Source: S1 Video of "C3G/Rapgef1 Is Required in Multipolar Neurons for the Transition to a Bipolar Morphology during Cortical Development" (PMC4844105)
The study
The authors inactivate Rapgef1 in the embryonic mouse cortex at different stages of neuron development and examine the shape, processes and migration of the neurons, partly by live imaging of brain slices.

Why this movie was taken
It is the wild-type control for slices from Rapgef1 flox/flox embryos. E13.5 brains were electroporated ex vivo with pEF-Cre, pEF-LPL-LynN-EGFP and pTα-LPL-H2B-RFP, then cut into 300 µm slices. Cre switches on both reporters by removing a stop cassette; no floxed Rapgef1 is present here. Green (LynN-EGFP) outlines labelled cells, which can include progenitors as well as neurons; red (H2B-RFP, neuron-specific promoter) marks nuclei of neurons. Single panel, confocal maximum projection of 10 planes 8–10 µm apart, one image every 30 min for about 22.5 h; clock zero is 30 h after electroporation. The arrow labelled PIA points towards the pial (outer) surface, at the top; a second white arrow points to a cell in the first frame. Scale bar 20 µm.

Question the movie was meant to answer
How do the shape, processes and position of a labelled neuron change over time in wild-type cortex?

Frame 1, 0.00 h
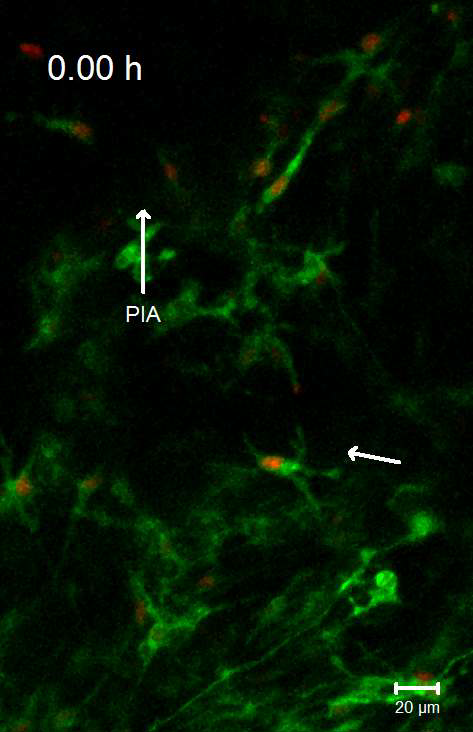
Newborn cortical neurons leave the germinal zone beside the ventricle and, in the intermediate zone, pass through a multipolar stage in which they extend and retract several thin processes. From other work, one process normally becomes the axon and another a pia-directed leading process; the bipolar neuron then migrates outward along radial glial fibres, its nucleus following the leading process. Rap1 signalling, which C3G activates, is thought to support this change partly through cadherin and integrin adhesion. Here Rapgef1 is intact, so the slice should show how far and how fast normal neurons make the transition.

The arrowed cell is a committed neuron, since its nucleus carries H2B-RFP, and it is still multipolar: LynN-EGFP outlines at least four processes, two angled toward the pia, one sideways with a swollen tip, and one toward the deeper tissue. None clearly dominates, and its soma lies across the radial axis, so it has not visibly committed to a direction. Nearer the pia, some neurons are already elongated with a thick process, probably further along in migration. Deeper, LynN-EGFP fills a mesh of branched cells and long fibres, which could be axons or radial glia. Rounded cells there without evident H2B-RFP may be progenitors or unhealthy cells.

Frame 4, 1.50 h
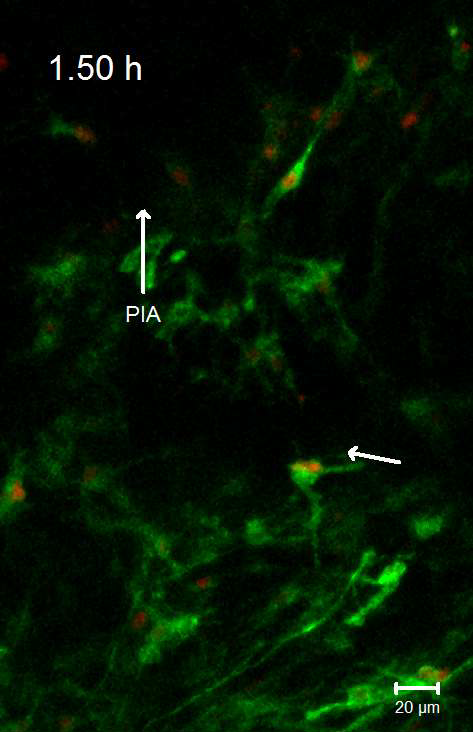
The arrowed neuron is still multipolar but has cut down its processes and moved sideways, not toward the pia. Its two pia-directed processes shrank to stubs within the first hour, while the process pointing into deeper tissue thickened, bent, then drew out into a tapering thread about twice its original length. The sideways process persists. Its nucleus crept a few micrometres, then advanced roughly 10 µm in the last half hour into the membrane-rich swelling ahead of it, more than neighbouring nuclei drifted. That swelling may hold the centrosome and Golgi, with microtubule and actomyosin forces moving the nucleus into it.

Such trial and withdrawal is known from multipolar neurons exploring before they choose an axis. The deep process could become the axon, but nothing here identifies it as one, and no leading process is established.

The bright deep cell without evident H2B-RFP has gone from rounded to elongated and branched, which makes my suggestion that it was unhealthy less likely.

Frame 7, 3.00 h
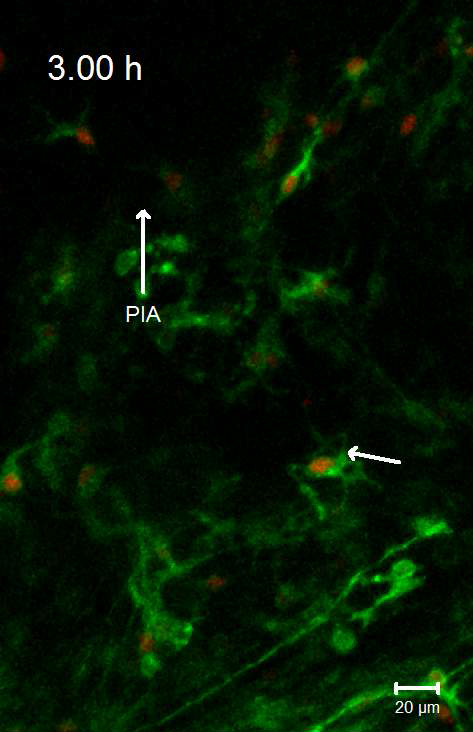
The arrowed neuron is still multipolar and has undone its earlier bias. The long process pointing into deeper tissue bent, lost its tapering thread and is now a shorter, blunt branch, which weakens my idea that it was becoming the axon. On the opposite flank, the single sideways process broadened over the first half hour and has split into several fine branches, some angled toward the pia. The nucleus shifted another 5 µm or so sideways, mostly early, then rounded up beside this active side. Probably actin-driven protrusion is outpacing microtubule stabilisation, so no branch has yet become a lasting leading process.

From a labelled pair of neighbours nearer the pia, a faint strand reached down at 2.5 h to within about 10 µm of the soma, then mostly faded by 3.0 h. It is probably a neighbour's exploring process, and it offers a possible contact on the pial side.

The elongated neuron nearer the pia shows no net advance: its nucleus stayed put while its leading process became kinked, as in the pauses known from saltatory migration.

Deeper, a long oblique fibre, probably an axon led by a growth cone, can again be followed to a labelled patch. It already touched that patch in the first hour and was lost from it by 1.5-2.0 h, so it either regrew along its old route or came back into view.

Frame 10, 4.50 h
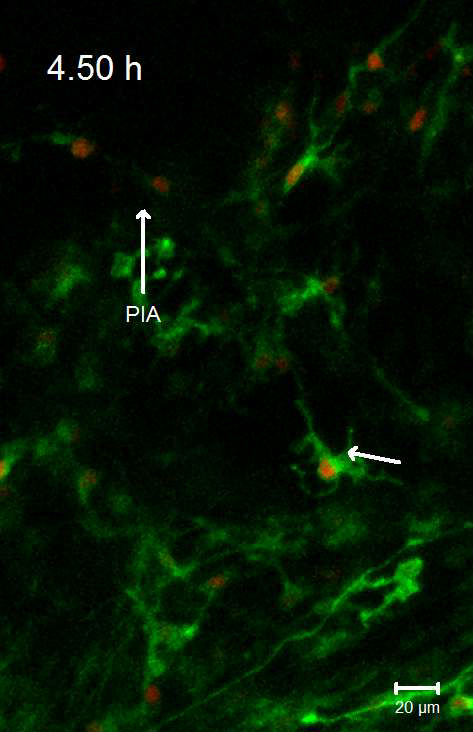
The arrowed neuron has shifted its growth toward the pia but is still multipolar. The blunt deep process collapsed into a bright bulb beside the soma within half an hour, while a new process started from the pial side of the soma. At 3.5 h a thin strand already spanned the roughly 35 µm to the labelled neighbours nearer the pia, but it dimmed midway and its outer part lay where their faint strand had been an hour earlier, so only its thicker base, about 10 µm, is clearly new growth from this cell. By 4.5 h that base had become a continuous process reaching about 30 µm from the nucleus, the best candidate yet for a leading process; it probably grew along the neighbour's strand or fills the same gap. A second, shorter pia-directed process followed. The bulb probably holds membrane recycled by retraction, and the thickening may reflect microtubules entering. The nucleus moved only about 3 µm, so the process is being built before any somal advance. Fine side and deep branches persist, and earlier pia-directed processes did not last.

The elongated neuron nearer the pia split its leading process into several branches, while its nucleus moved no more than neighbours drifted. Its pause therefore includes renewed exploration.

The oblique fibre now passes beyond the labelled patch, strengthening the case that it is a growing axon.

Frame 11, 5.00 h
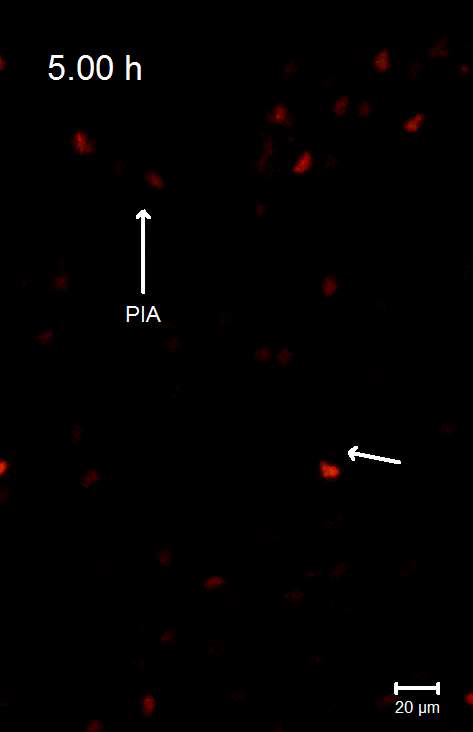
The cortical neurons' nuclei carry on as before, but their processes cannot be followed here: LynN-EGFP vanishes from every cell at once while H2B-RFP persists, so this is almost certainly a missed channel, not withdrawal or death.

The arrowed neuron's nucleus has stayed within about 2 µm of its last position, so the soma has still not followed the new pia-directed process. Its outline changed from rounded to broader and slightly angular. Cytoskeletal forces may be deforming it, though a turn of the nucleus would look similar. Whether the candidate leading process survived is unknown.

Nearer the pia, the elongated neuron's nucleus advanced roughly 5–6 µm along its axis toward the pia, more than most neighbours, which shifted about 1–4 µm in mixed directions. This may be the start of a new somal step after its exploratory pause. It is a single interval, and the missing membrane label makes the nuclear position harder to compare, so it needs confirming.

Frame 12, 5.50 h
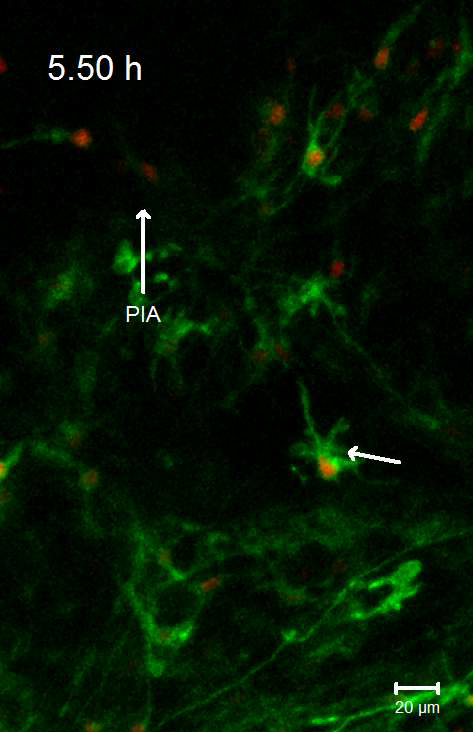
The arrowed neuron has kept its bias toward the pia, though it remains multipolar. LynN-EGFP is back in all cells, confirming a missed channel at 5.0 h. The main pia-directed process still reaches about 40 µm from the nucleus, so it has lasted at least an hour, and a shorter pia-directed branch stands beside it. The deep bulb is no longer distinct and may have been absorbed into the soma. Membrane now lies mostly on the pial side of the nucleus, with side branches reduced to short, curled or broken-looking remnants. The nucleus shifted only about 1–2 µm. Probably microtubules are stabilising the main process, but the soma is not yet being pulled into it.

The branched neuron nearer the pia moved its nucleus another 6 µm or so, more sideways than outward, toward its oblique branches. Two successive shifts favour a real somal step. A nucleus midway between the two cells moved about 9 µm, mostly toward the pia, beyond most neighbours' drift, but its faint membrane label hides which process it is following.

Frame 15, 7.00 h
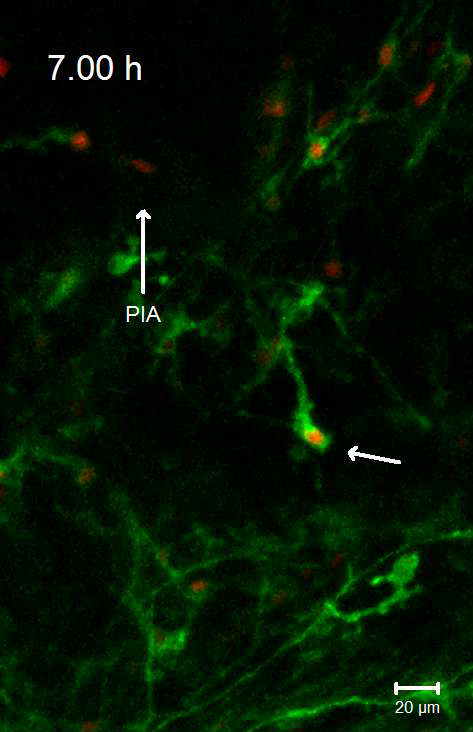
The arrowed neuron has made the multipolar-to-bipolar-like change: it now has one dominant leading process toward the pia, and its soma has begun to follow. The main process thickened first, while the nucleus moved only about 3 µm. The nucleus then advanced faster and stretched obliquely toward the base of the shorter pia-directed branch. In the last half hour that branch disappeared and the nucleus swung into line with the main process, for a net move of about 15 µm, mostly outward. Losing the rival branch probably let microtubule pulling and rear actomyosin contraction act along one axis.

The leading process now reaches roughly 45–50 µm, though its tip overlaps another labelled cell. A faint sideways thread remains, and another beneath the soma could be a trailing process or early axon.

The branched neuron nearer the pia moved its nucleus only about 3 µm net, so its apparent somal step has stalled.

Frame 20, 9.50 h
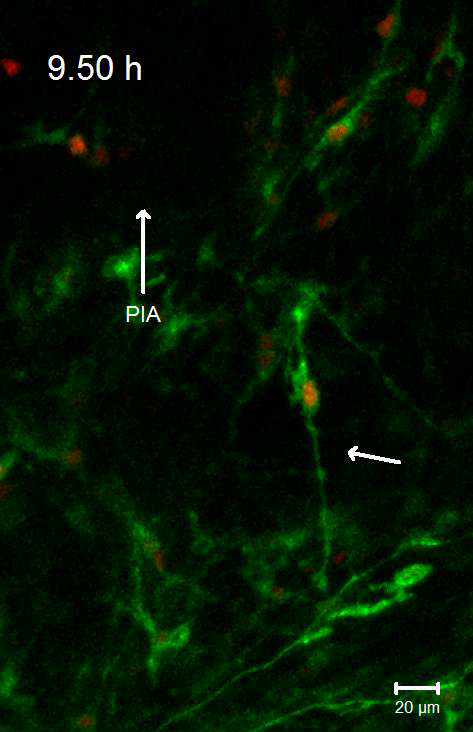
The arrowed neuron has become essentially bipolar: its soma took one large step toward the pia, then it grew what is very probably its axon. The nucleus jumped about 15 µm into the leading process in the first half hour, then gained only about 5 µm in two hours, the jump-and-pause pattern of saltatory migration.

The rear was first a short, ragged tail. A thin process with a swollen, growth-cone-like tip then advanced steadily into deeper tissue at about 25 µm/h, ending nearly 90 µm from the nucleus. Because the soma was almost still, this is active extension, not a tail left behind; no axonal marker confirms its identity. Fine branches on the pial side show that exploration continues, while the nucleus has elongated radially.

The neuron nearer the pia, stalled at first, resumed: its nucleus moved about 12 µm along a thickened oblique process in the last hour. Another nucleus, its membrane barely visible, moved about 23 µm outward, mainly in two steps.

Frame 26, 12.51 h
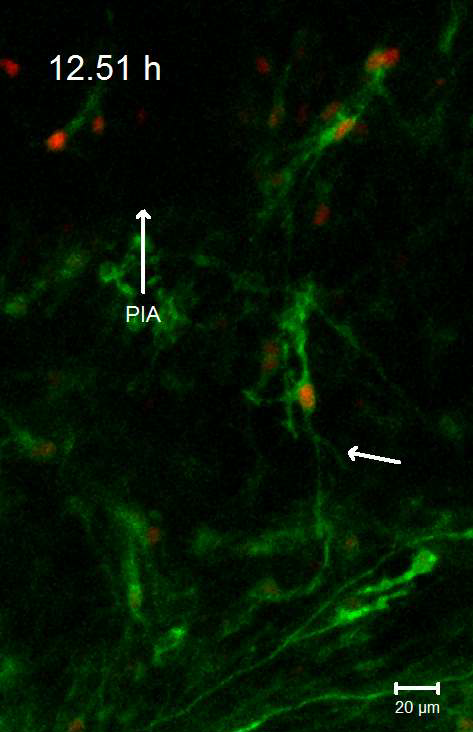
The arrowed neuron has paused and reopened exploration, so "essentially bipolar" was too settled: its nucleus made no net advance in three hours. The leading process persists but ends in a broad tuft. From about 11 h, branches reappeared around the soma, one reaching roughly 25-30 µm sideways, and a thin twig grew from the probable axon's base. Probably the growth cone has not yet found a support that can carry the pull on the nucleus.

The probable axon also stopped its steady extension. Near the oblique fibres its end forked, shortened, advanced faintly and then curved sideways, while its shaft thinned. This resembles a growth cone sampling a fibre-rich territory before choosing a direction, although overlap with another labelled process hides the final tip.

The slice still supports migration. Nearer the pia, one nucleus travelled about 20 µm obliquely outward, while another shifted about 10 µm sideways as its lateral process gave way to a pia-directed one, which might belong to its neighbour.

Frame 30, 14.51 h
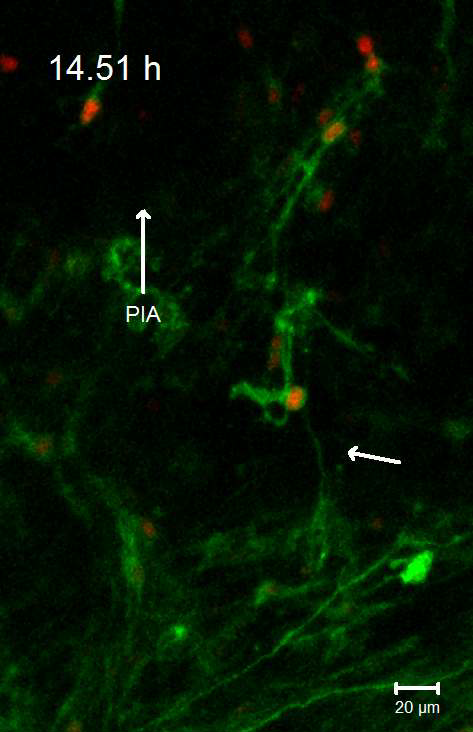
The arrowed neuron has slipped further back toward a multipolar shape, its sideways branches now competing with the pia-directed process. They thickened and merged into one stout process about 25-30 µm long, while a lower branch put out a twig, then curled into a loop. The nucleus stayed put for an hour, then shifted about 5 µm toward this side and rounded. Two thin strands still run to the pial tuft, one possibly a neighbour's. Probably cytoskeletal pull is being shared between axes.

The probable axon lost its basal twig but persists as a thin thread. Its apparent sideways turn no longer connects; that segment may belong to a neighbouring cell, which weakens my steering idea.

The bright deep cell withdrew its processes, rounded to about 12 µm, then sprouted stubs again. Intermediate progenitors round up like this to divide, but no daughters appear, so stress remains possible.

Nearer the pia, one nucleus advanced about 20 µm obliquely outward and another about 14 µm, so the arrowed cell's pause is its own.

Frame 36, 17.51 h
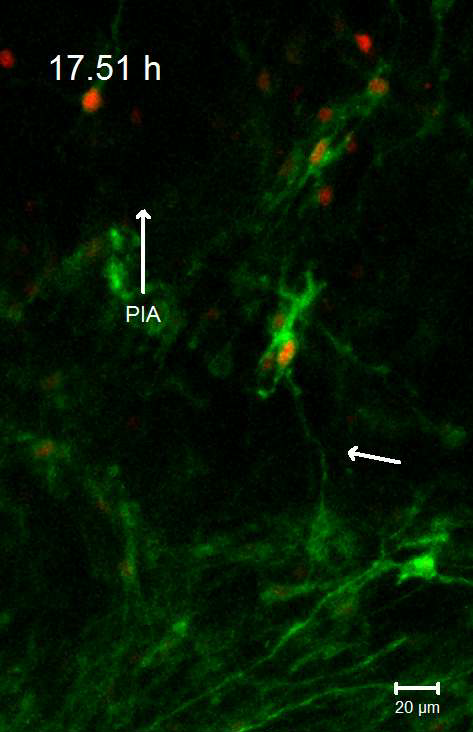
The arrowed neuron has dropped its sideways alternative and resumed migration toward the pia, so its slide back toward multipolarity was a temporary pause. The stout lateral process thinned over about 2 h while membrane consolidated into one thick pia-directed process, although faint neighbouring nuclei alongside may add some of that membrane. The nucleus crept outward several micrometres, stretched along this axis, jumped about 12 µm past one of those neighbours between 16.5 and 17.0 h, then barely moved. The leading tip gained much less, so the soma closed up on it. Probably pull concentrated on one axis again; the lateral remnant now trails curled behind the soma.

The probable axon stayed connected through the jump; its shaft lengthened mainly because the soma moved away, while its end blurs into the deep fibres.

The bright deep cell regrew several branched processes without producing visible daughters, which argues against both division and death.

Nearer the pia, the neuron that had earlier branched and then resumed slid back about 14 µm within half an hour, into the thick, membrane-rich process on its deep side. Another nucleus fell back gradually by about 10 µm, while others held position. Outward steps can thus be partly undone, and in the first cell the thick process ahead of the moving nucleus points to active movement rather than slice drift.

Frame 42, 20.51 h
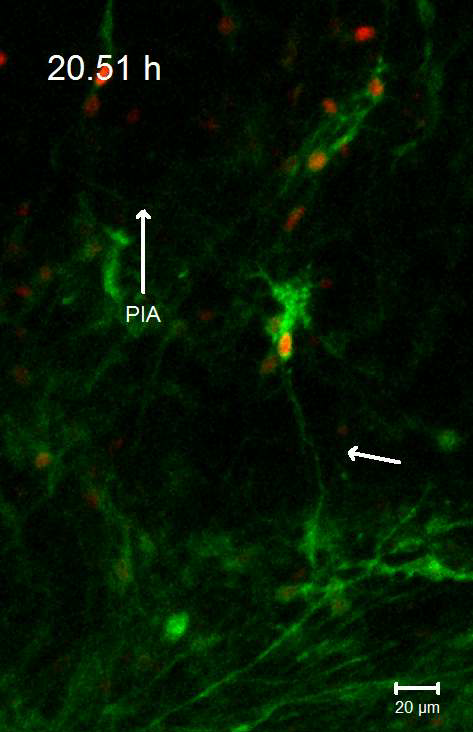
The arrowed neuron has entered another pause. Its nucleus crept only about 3 µm outward in three hours, while the end of its leading process forked repeatedly, then broadened by 20.5 h into a web-like tuft with fine twigs. Probably actin-driven protrusion is searching for adhesion, without one branch stable enough to carry the soma. Unlike the earlier pause, no lateral process rivals this axis: the curled remnant behind the soma broke into beads and a faint trace by 19-19.5 h and was gone by 20.5 h, though the dim neighbouring nucleus there may own part of it. The probable axon persists, still merging with deep fibres. The cell therefore keeps its bipolar axis while exploring at the leading end.

Nearer the pia, a bright nucleus advanced about 12 µm outward below a thickened process; the dim one exposed behind it was probably hidden by overlap. Another moved about 17 µm obliquely inward, mostly after 19.5 h, stretching along its path, which looks more like active movement than passive recoil.

Deeper, the bright branched cell flattened into its processes, while another brightened and rounded to about 11 µm; pre-division rounding or stress could explain this.

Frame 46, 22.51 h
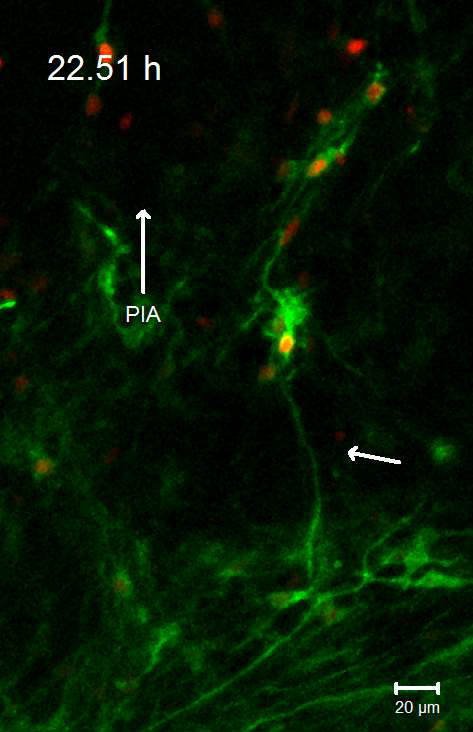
The arrowed neuron ends the movie in its second pause, keeping a bipolar axis. Its nucleus made no net advance in two hours, while the leading tuft stayed broad and kept reshaping its twigs. At 21.5 h a twig stood out from the tuft toward the pia, and by 22.0 h a thin curved strand links the tuft to an elongated nucleus there. It could be that twig grown longer. It could equally be a process the neighbour sends ahead of itself, since that nucleus is the one that had been moving inward, toward the tuft. The strand therefore does not prove an advance.

The probable axon persists: within half an hour its end extended to a labelled spot among the deep fibres, where it remained. Its shaft brightened toward the end, but only to levels it had shown before, so this is no sign of maturation. It may be fasciculating with existing axons, though a nucleus beside the spot means it could be another cell.

Migration elsewhere continues: one nucleus moved about 10 µm outward, mostly early, and another cell extended a process roughly 20 µm obliquely toward the pia.

The deep rounded cell spread out by 21.0 h without visible daughters, which weakens the division idea. In this wild-type slice, polarisation is thus achieved through reversals, and migration through steps separated by long exploratory pauses.

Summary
Newborn cortical neurons acquire an axis by testing processes, stabilising some and withdrawing others, then moving the nucleus along the favoured one. The arrowed H2B-RFP-positive neuron began multipolar, and its nucleus moved about 24 µm, mostly sideways, by 4.5 h as processes formed and collapsed. A pia-directed process grew between 3 and 4.5 h, became dominant by 7 h, and the soma followed, jumping about 15 µm by 7.5 h. A probable axon then grew into deeper tissue, ending nearly 90 µm from the nucleus by 9.5 h. The neuron paused and regrew lateral branches from about 11 h; by 14.5 h these rivalled the pia-directed process. It dropped them and jumped about 12 µm between 16.5 and 17 h, then paused again until 22.5 h, keeping its bipolar axis. Net outward movement was about 52 µm. Neighbours moved at other times, some inward. Cytoskeletal forces probably drive these changes, but none was labelled.

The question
The movie answers this clearly for one wild-type neuron's shape and position, but only partly for process identity and for wild-type cortex generally. The neuron is multipolar at 0 and 4.5 h, has a dominant pia-directed process at 7 h, regains lateral branches at 14.5 h, and at 22.5 h sits about 52 µm closer to the pia, with a thread of roughly 110-115 µm reaching the deep fibres. Polarisation is therefore achieved but reversible, and migration is stepwise. No axonal marker confirms the thread, overlap hides both tips, and the membrane channel is missing at 5 h. The movie alone cannot show what C3G does; that requires the mutant slices.

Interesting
First, the arrowed neuron built its leading process and moved its soma before extending the probable axon, whereas other work describes the axon forming during the multipolar stage, before the pia-directed leading process (PMC4231986, PMC4389351). The study's other wild-type movie fits that usual order: a sideways axon is long by 8 h, while the processes toward the pia are still branched. The order in this cell is fairly clear, though an earlier axon could have been too thin to see. Live axonal and centrosome markers in many cells would test it.

Second, labelled neighbours present at 0 h may have helped set the axis. At 2.5 h a faint strand from them reached down almost to the arrowed soma, and an hour later the new leading process began in the same gap. Its tip then stayed by the neighbours while the soma closed up on it in steps. They may guide, anchor or obstruct the cell, or supply part of the apparent tuft. Confidence is low; two-colour sparse labelling with thinner optical sections, then ablation of the neighbours, could separate these.

Third, some neurons' nuclei moved inward by 10–17 µm while others held position, so outward steps can be undone. In one, the nucleus slid 14 µm in half an hour into a thick process on its deep side, which favours active reversal over slice drift. The movement is moderately certain, its cause unknown. Tracking nuclei in three dimensions alongside radial glia, with and without myosin II inhibition, would distinguish active reversal from recoil.

